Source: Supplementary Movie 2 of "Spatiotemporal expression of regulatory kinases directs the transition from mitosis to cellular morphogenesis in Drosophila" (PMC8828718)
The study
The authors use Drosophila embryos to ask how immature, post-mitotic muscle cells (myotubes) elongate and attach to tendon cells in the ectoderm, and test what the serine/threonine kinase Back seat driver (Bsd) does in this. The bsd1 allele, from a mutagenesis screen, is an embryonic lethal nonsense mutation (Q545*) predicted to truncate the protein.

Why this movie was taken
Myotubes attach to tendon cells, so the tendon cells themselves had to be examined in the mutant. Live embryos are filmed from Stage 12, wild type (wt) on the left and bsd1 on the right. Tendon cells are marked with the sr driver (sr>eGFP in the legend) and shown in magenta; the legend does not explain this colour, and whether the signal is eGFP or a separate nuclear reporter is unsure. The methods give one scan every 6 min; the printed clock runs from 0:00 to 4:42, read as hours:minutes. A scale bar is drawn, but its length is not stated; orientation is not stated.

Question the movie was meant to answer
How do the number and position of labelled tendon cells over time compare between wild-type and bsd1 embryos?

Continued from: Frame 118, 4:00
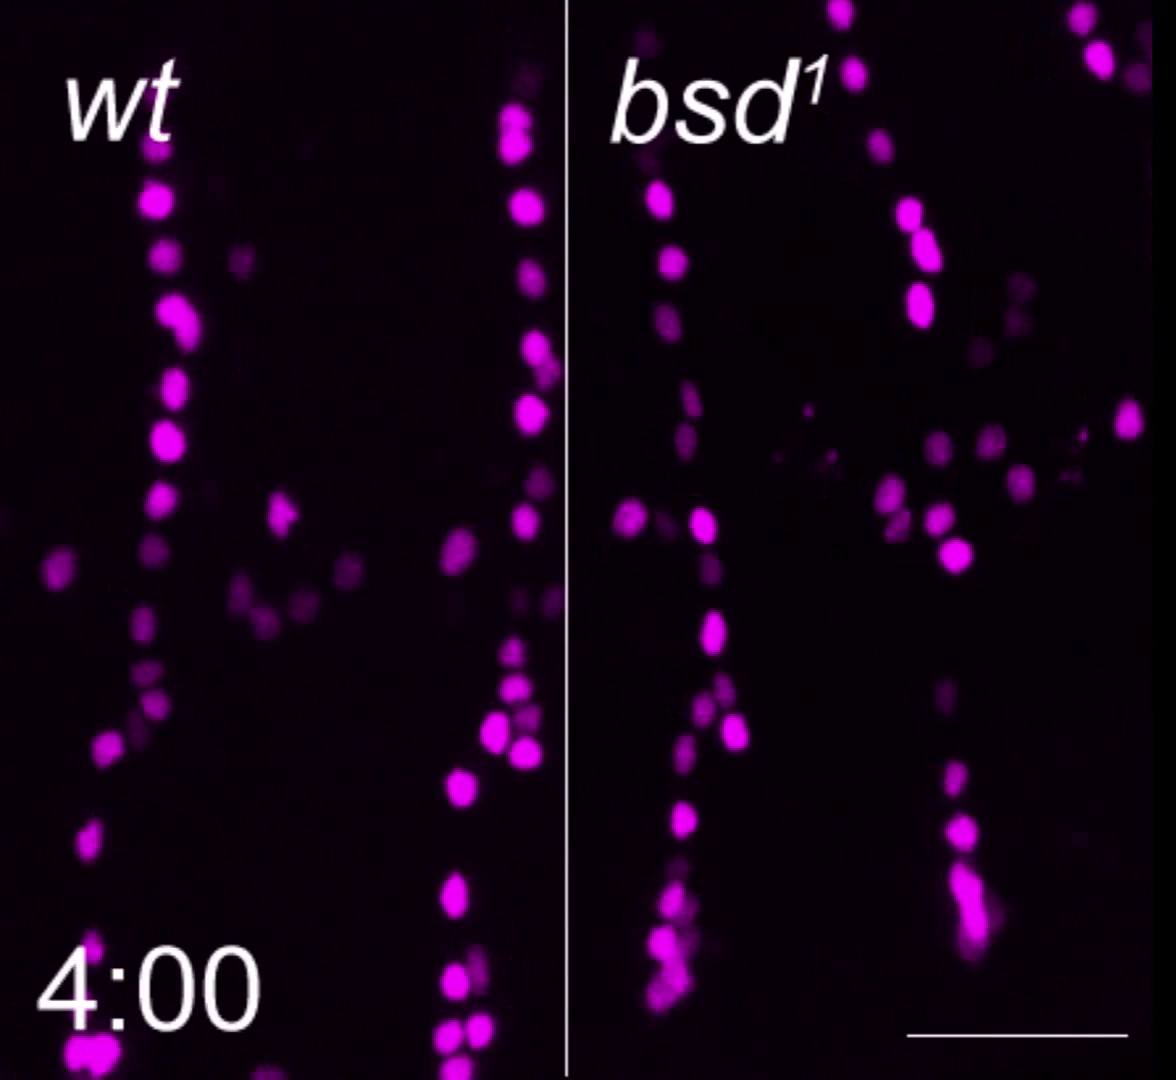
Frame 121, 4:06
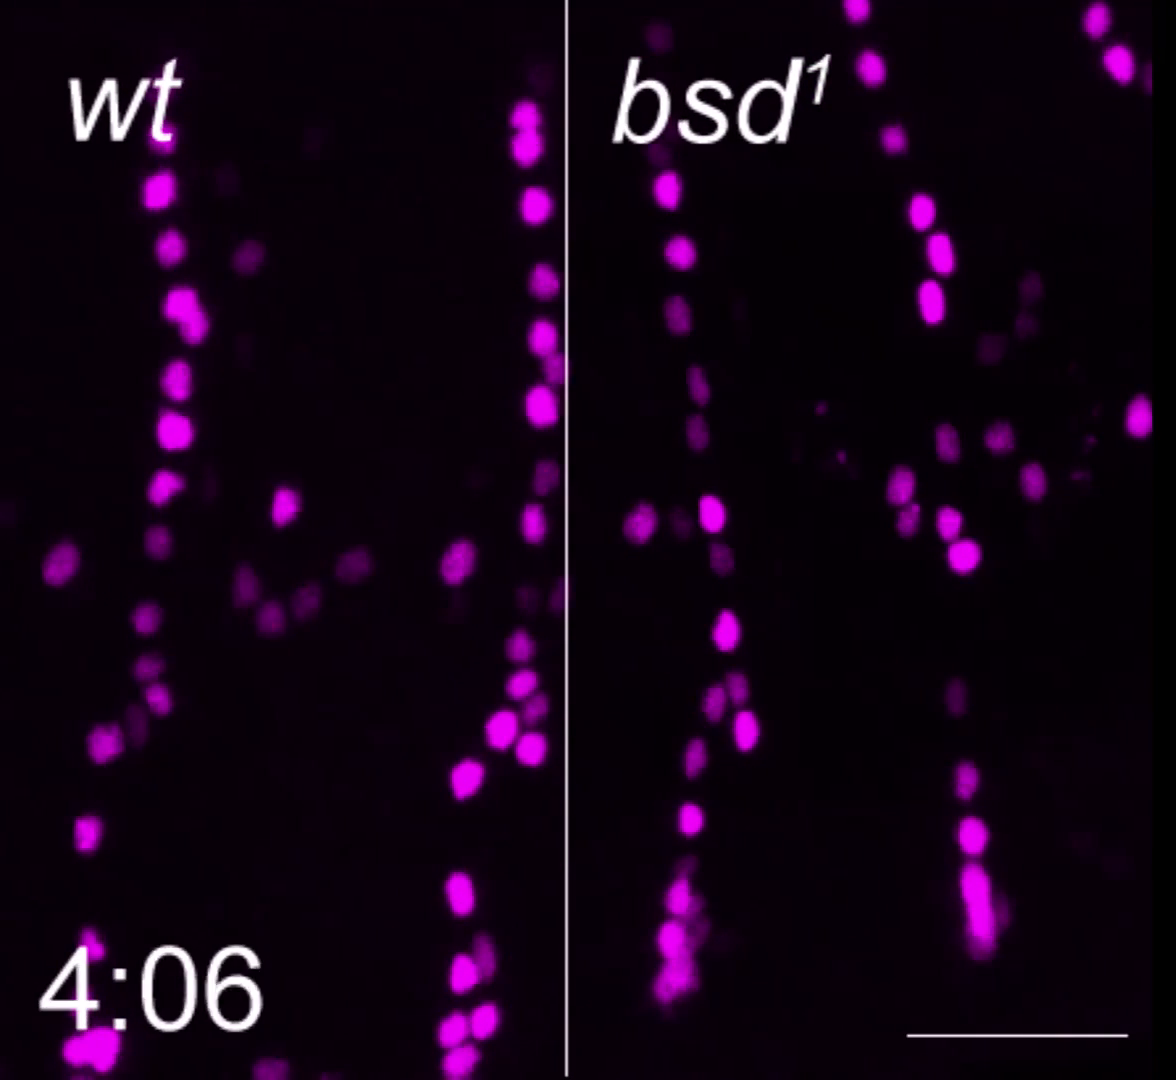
The ectoderm still carries its tendon cells as a sheet in this scan, while single cells shift locally against their neighbours. In the first bsd1 file, the beside-file cell sinks slightly as the strong cell next to it rises, undoing the climb seen at 4:00, so that shear was a brief back-and-forth movement, not directed migration. The wild-type cell beside the second file also slips downward while nearby file cells hold or rise. Both genotypes therefore show this looseness, perhaps through cell-shape change or, if the reporter is nuclear, nuclear movement.

Upper cells of the first bsd1 file rise and lower ones barely move, opening the gap below the strong cell; transient strain or tilt could explain this.

Late sr-positive cells continue to surface. In wild type another faint cell joins the small group beside the upper first file, one shows beside that file's middle and one below the beside-file cell of the second file; in bsd1 a hint of one appears beneath the intersegmental group. Their gradual rise in place again favours late reporting over division.

The lobed wild-type intersegmental cell is again one compact oval, which argues against division. One dim bsd1 intersegmental cell turns irregular but stays single. The tiny mutant bodies dim further, though focus may contribute.

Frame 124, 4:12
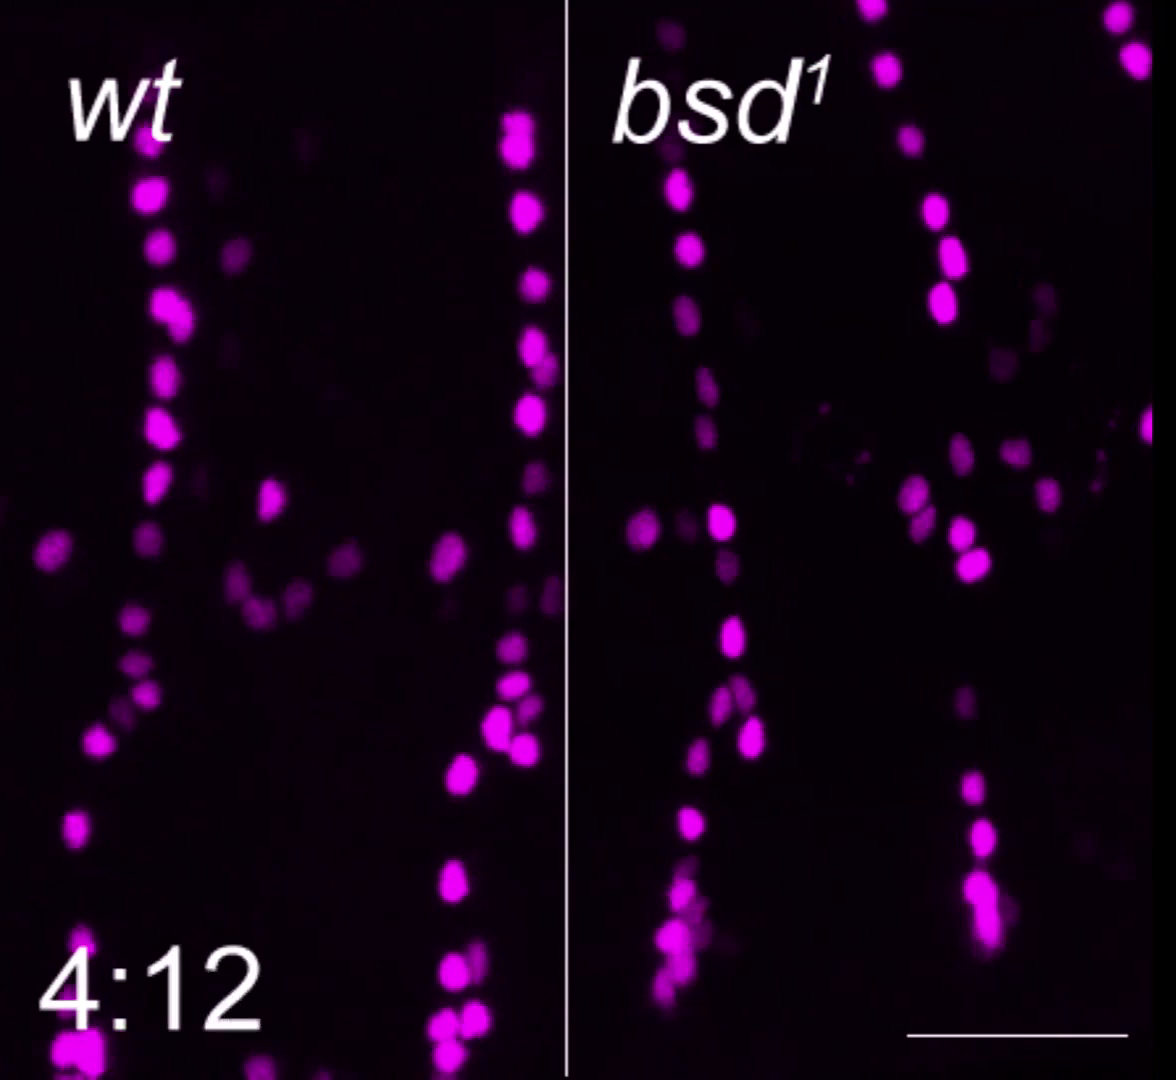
The bsd1 ectoderm stretches locally along its files in this scan, while its established tendon cells keep their order. The upper cells of the first two files barely descend, but those midway down sink several times farther, so the gap above the first file's strong cell opens by about 10%. That cell reverses its 4:06 rise and its beside-file neighbour sinks with it, supporting reversible tissue strain over directed migration. In wild type, the cell beside the first file climbs about half a cell length while nearby file cells mostly hold, the one beside the second file rises only slightly, and one isolated cell low in the second file moves up, so both genotypes show this local slippage.

Two very faint bsd1 cells are now just detectable, one beside the upper first file and one beneath the intersegmental group, and the faint wild-type cells beside the first file mostly strengthen. The mutant is therefore still recruiting late-reporting cells at places resembling those in wild type.

The dim bsd1 intersegmental cell that looked irregular is again a smooth oval, arguing against early fragmentation. Both mutant tips again show overlapping cells, probably through tilt or focus.

Near the first mutant file, one or two tiny bodies shift more than nearby tendon cells, and an extra faint dot appears. Drifting or still-breaking debris would fit, but a focus change could also reveal that dot.

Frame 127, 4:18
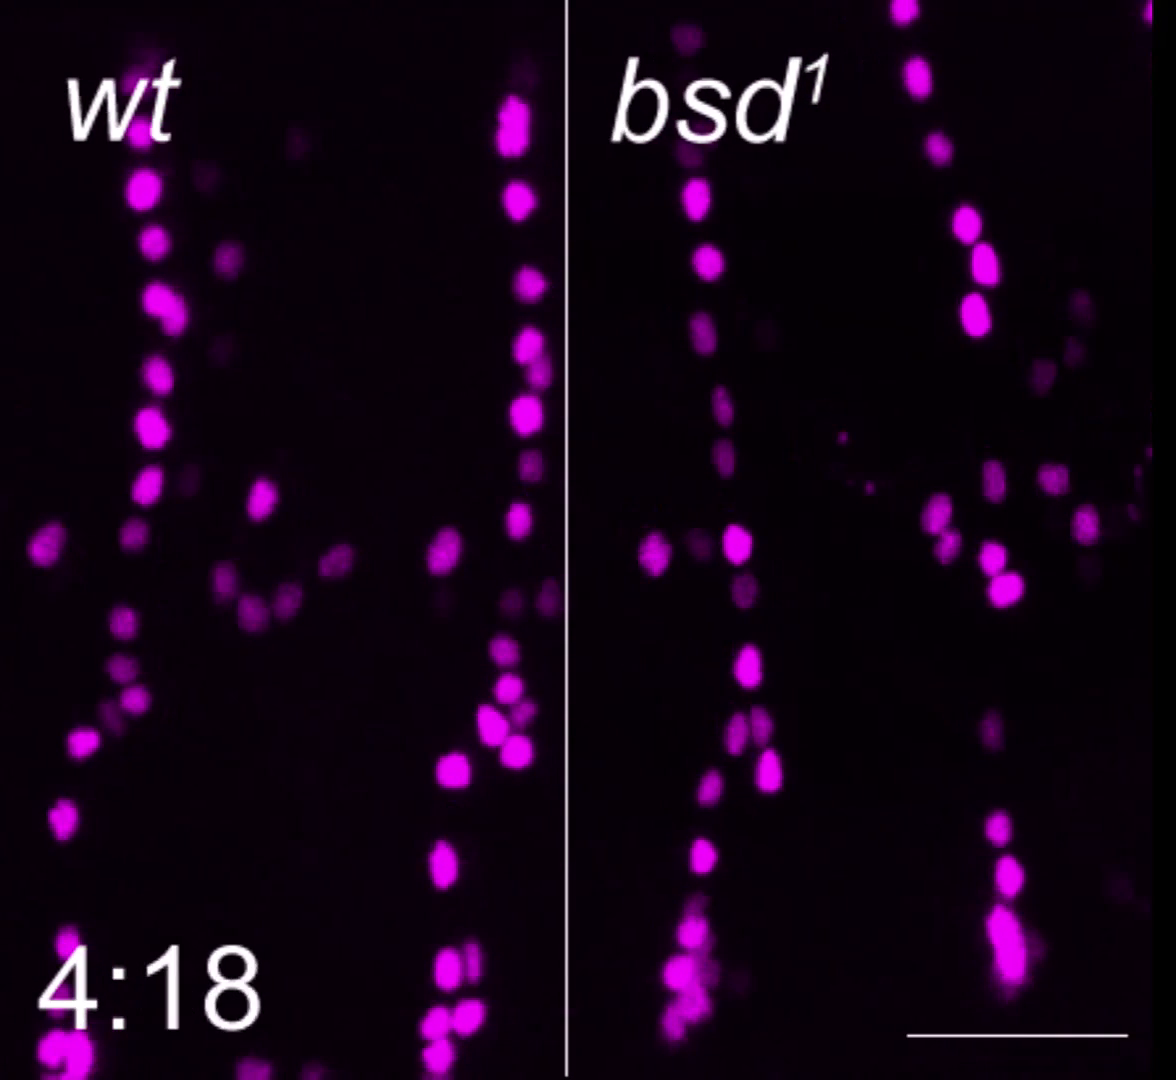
The bsd1 ectoderm stretches again as a connected sheet, carrying its tendon cells without reordering or visible division. In the first two files the lower cells descend about three to four times farther than the upper ones, so each file lengthens by a few percent. The middle file moves sideways nearly twice as far as the first, widening the space between them by about 5%. This two-axis expansion resembles 3:42, which reversed within one scan, so transient tilt or elastic strain is as likely as lasting growth. The strong third-file cells are carried almost out of view rather than lost.

Wild-type tissue shifts less, but one isolated low cell in the second file rises again toward its upper neighbour while that neighbour barely moves. Two scans in one direction hint at more than back-and-forth slippage, perhaps local cell-shape change, but migration remains unproven.

The late, faint sr-positive cells of both genotypes keep strengthening in place. One of them is the single cell inside the middle mutant file's gap, which is now easy to see, so that gap is narrowing by late reporting although part of it stays unlabelled. The extra tiny dot near the first mutant file is no longer visible, compatible with clearance or focus change.

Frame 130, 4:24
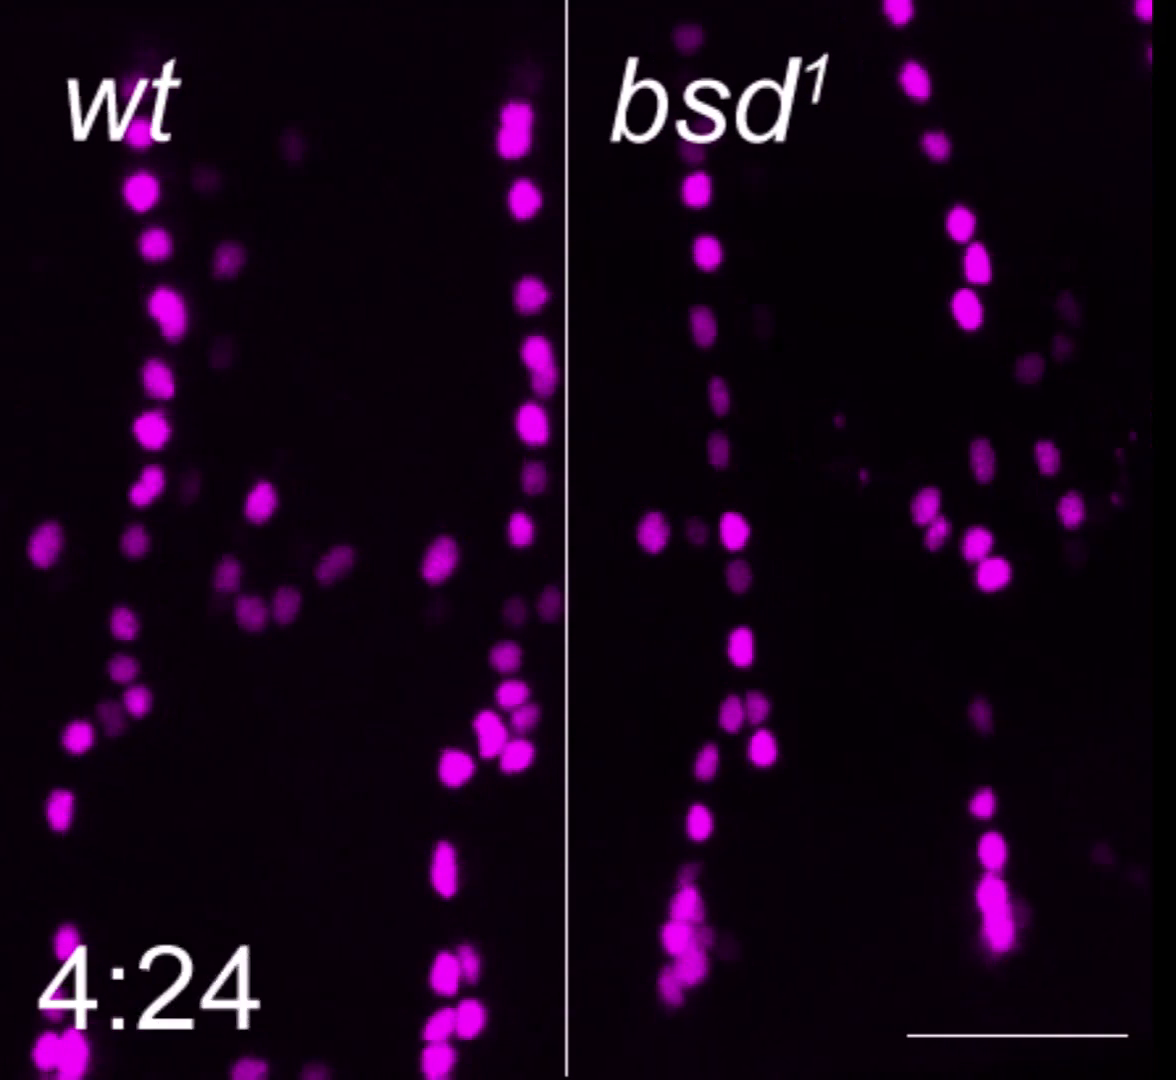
The bsd1 ectoderm recoils in this scan, largely undoing the 4:18 expansion while its tendon cells keep their order. The upper cells of the first two files rise little or not at all, whereas those near the tips climb several times farther, so each file shortens by roughly 3–5%. The files also draw closer together and a strong third-file cell returns to view. This second expansion and recoil suggests repeated elastic strain or embryo tilt. Contracting muscle is a less likely cause, because embryonic movements usually begin 14–16 h after egg laying (PMC11175612), later than about four hours after Stage 12. The beside-file cell of the first file again outclimbs its strong neighbour, as at 4:00, so this local shear recurs with the strain.

In wild type, the isolated low cell in the second file elongates and moves slightly away from its upper neighbour. That reversal weakens my 4:18 hint of sustained movement. Higher in that file, a block of cells descends while the cell above holds, opening one gap, so wild-type tissue also strains unevenly. The faint wild-type cells beside the first file now carry about twice their 4:06 signal or more, so late reporting continues. The tiny mutant bodies now travel with the sheet.

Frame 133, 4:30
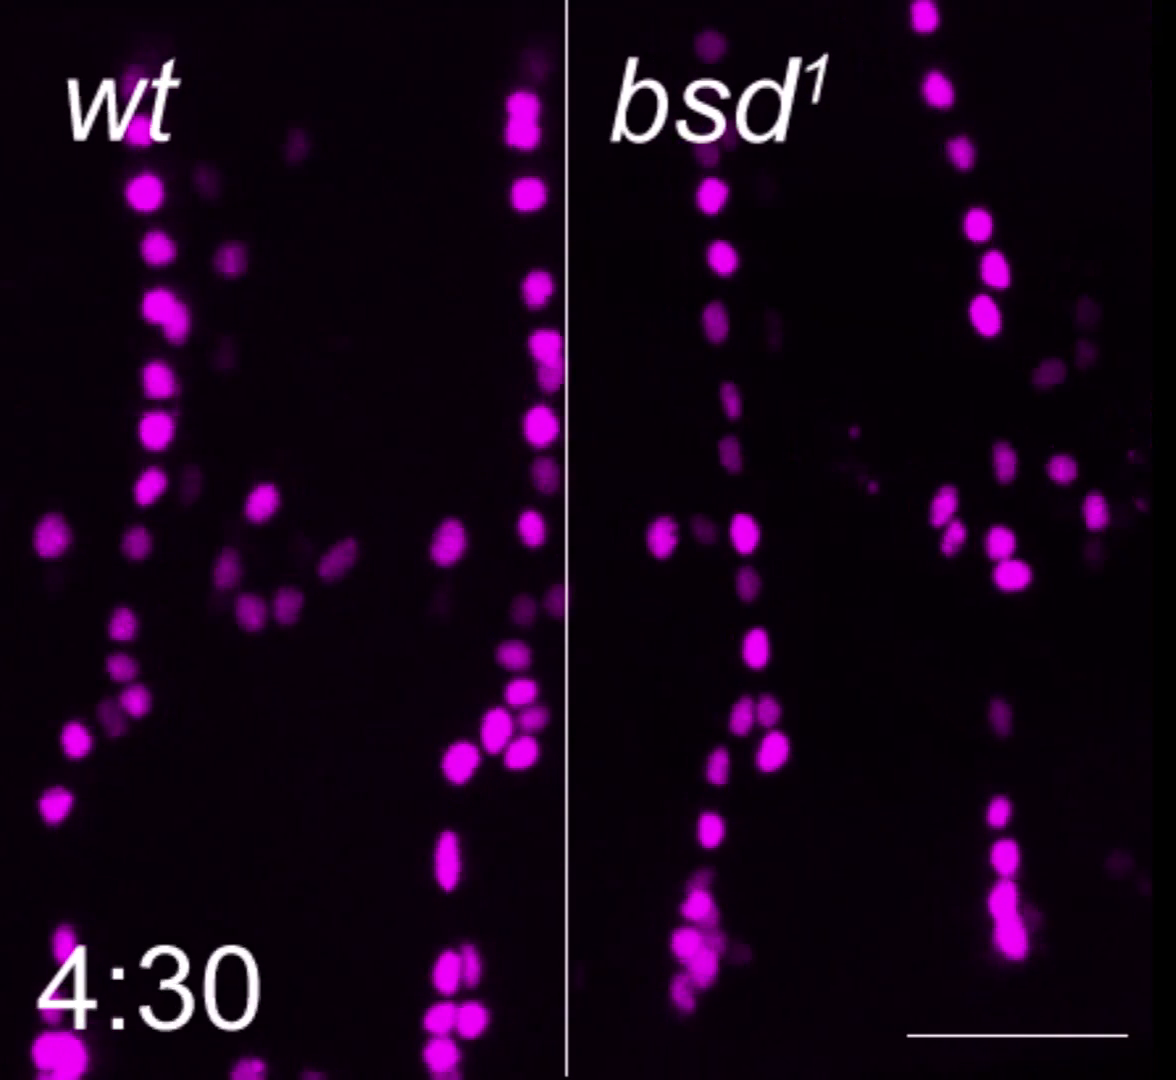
The bsd1 ectoderm fans apart in this scan, carrying its tendon cells without reordering or visible division. Upper middle-file cells move away from the first file up to about twice as far as the lower tip, so the files separate above but not at their tips. Neither file lengthens much, unlike at 4:18. Slight embryo rotation plus local epithelial strain could explain this better than renewed stretching along the files. The strong third-file cell drifts out of view again, so it is not lost.

In wild type, both beside-file cells rise while neighbouring file cells nearly hold, most clearly at the second file. The first file's cell did this at 4:12, so local slippage recurs, and in more than one segment, rather than being steady migration. One lobed first-file cell becomes a single oval while another above it looks more lobed, probably changing overlap.

A second faint bsd1 cell appears beside the upper first file, close to its top, making that row more like the one already visible in wild type. The tiny mutant bodies between the files sink farther than nearby tendon cells, so my 4:24 remark that they travel with the sheet does not hold throughout.

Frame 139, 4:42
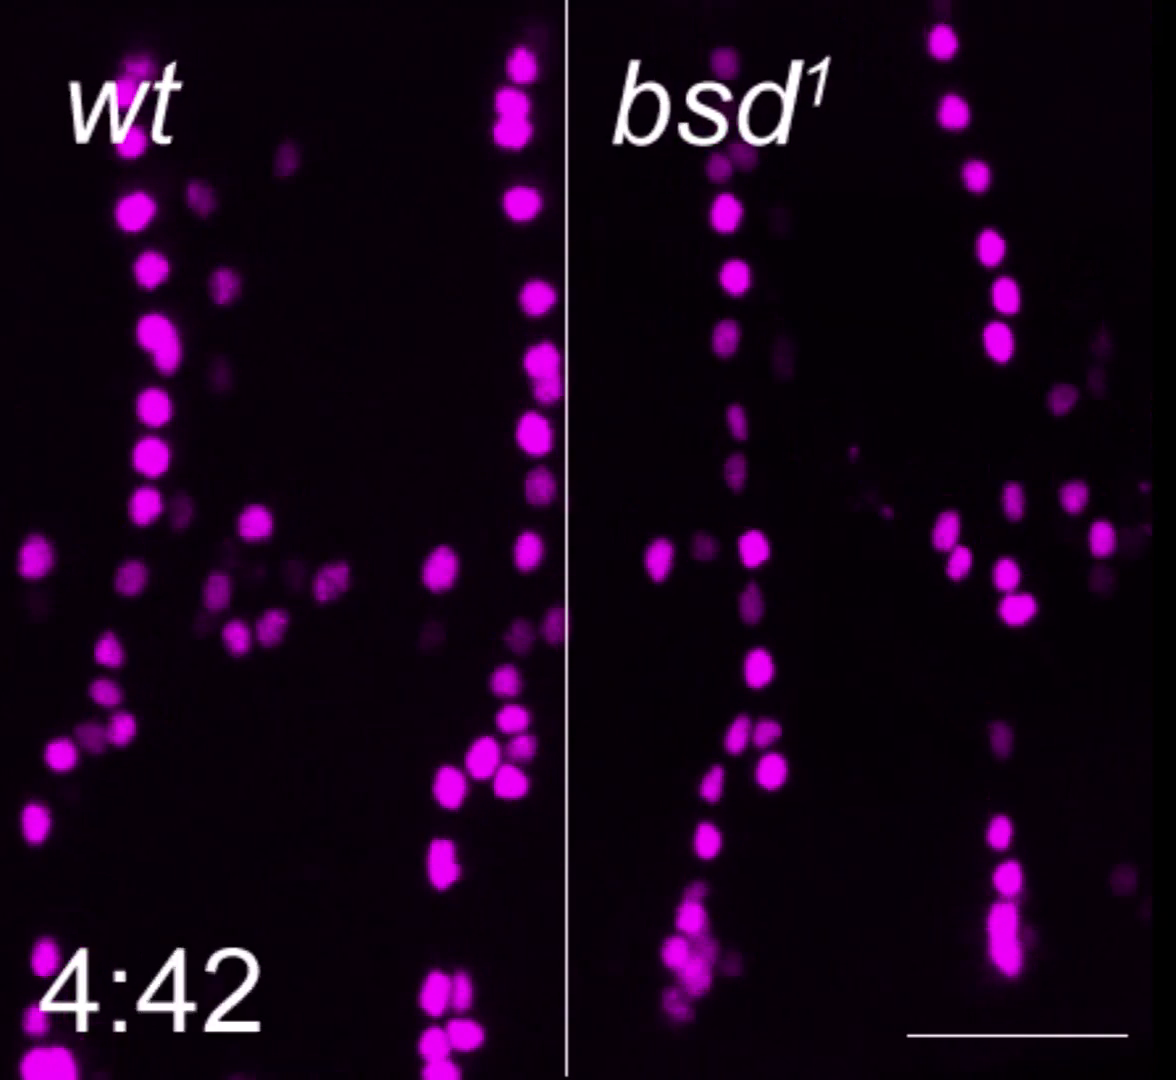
The main tendon pattern holds to the end of the movie while the ectoderm carries and strains it unevenly, and late cells are still being added. In bsd1, mid-file cells of the middle file sink farther than those at either end, opening the spacing above them by roughly 8%; the gap below, now containing one late cell, stays partly unlabelled, but a gap of similar length remains low in the first wild-type file. Wild-type mid-file spacing also opens, most clearly in the first file, so this strain is not mutant-specific. The isolated low wild-type cell again approaches its upper neighbour and becomes shorter and broader, so I discounted net movement too firmly at 4:24; shape change or overlapping nuclei could contribute. The top cell of that file brightens within one scan, favouring entry into focus over new expression. The tiny mutant bodies between files spread apart.

Both embryos end with segmental files, beside-file cells, intersegmental cells and faint late cells beside the upper first file, these fewer and dimmer in bsd1. Between the first two bsd1 files, only the tiny bodies lie where wild type has its intersegmental group. Gross tendon-cell loss or misplacement therefore does not readily explain bsd1 attachment defects, although one embryo per genotype and unlabelled muscles leave subtle deficits and tendon function untested.

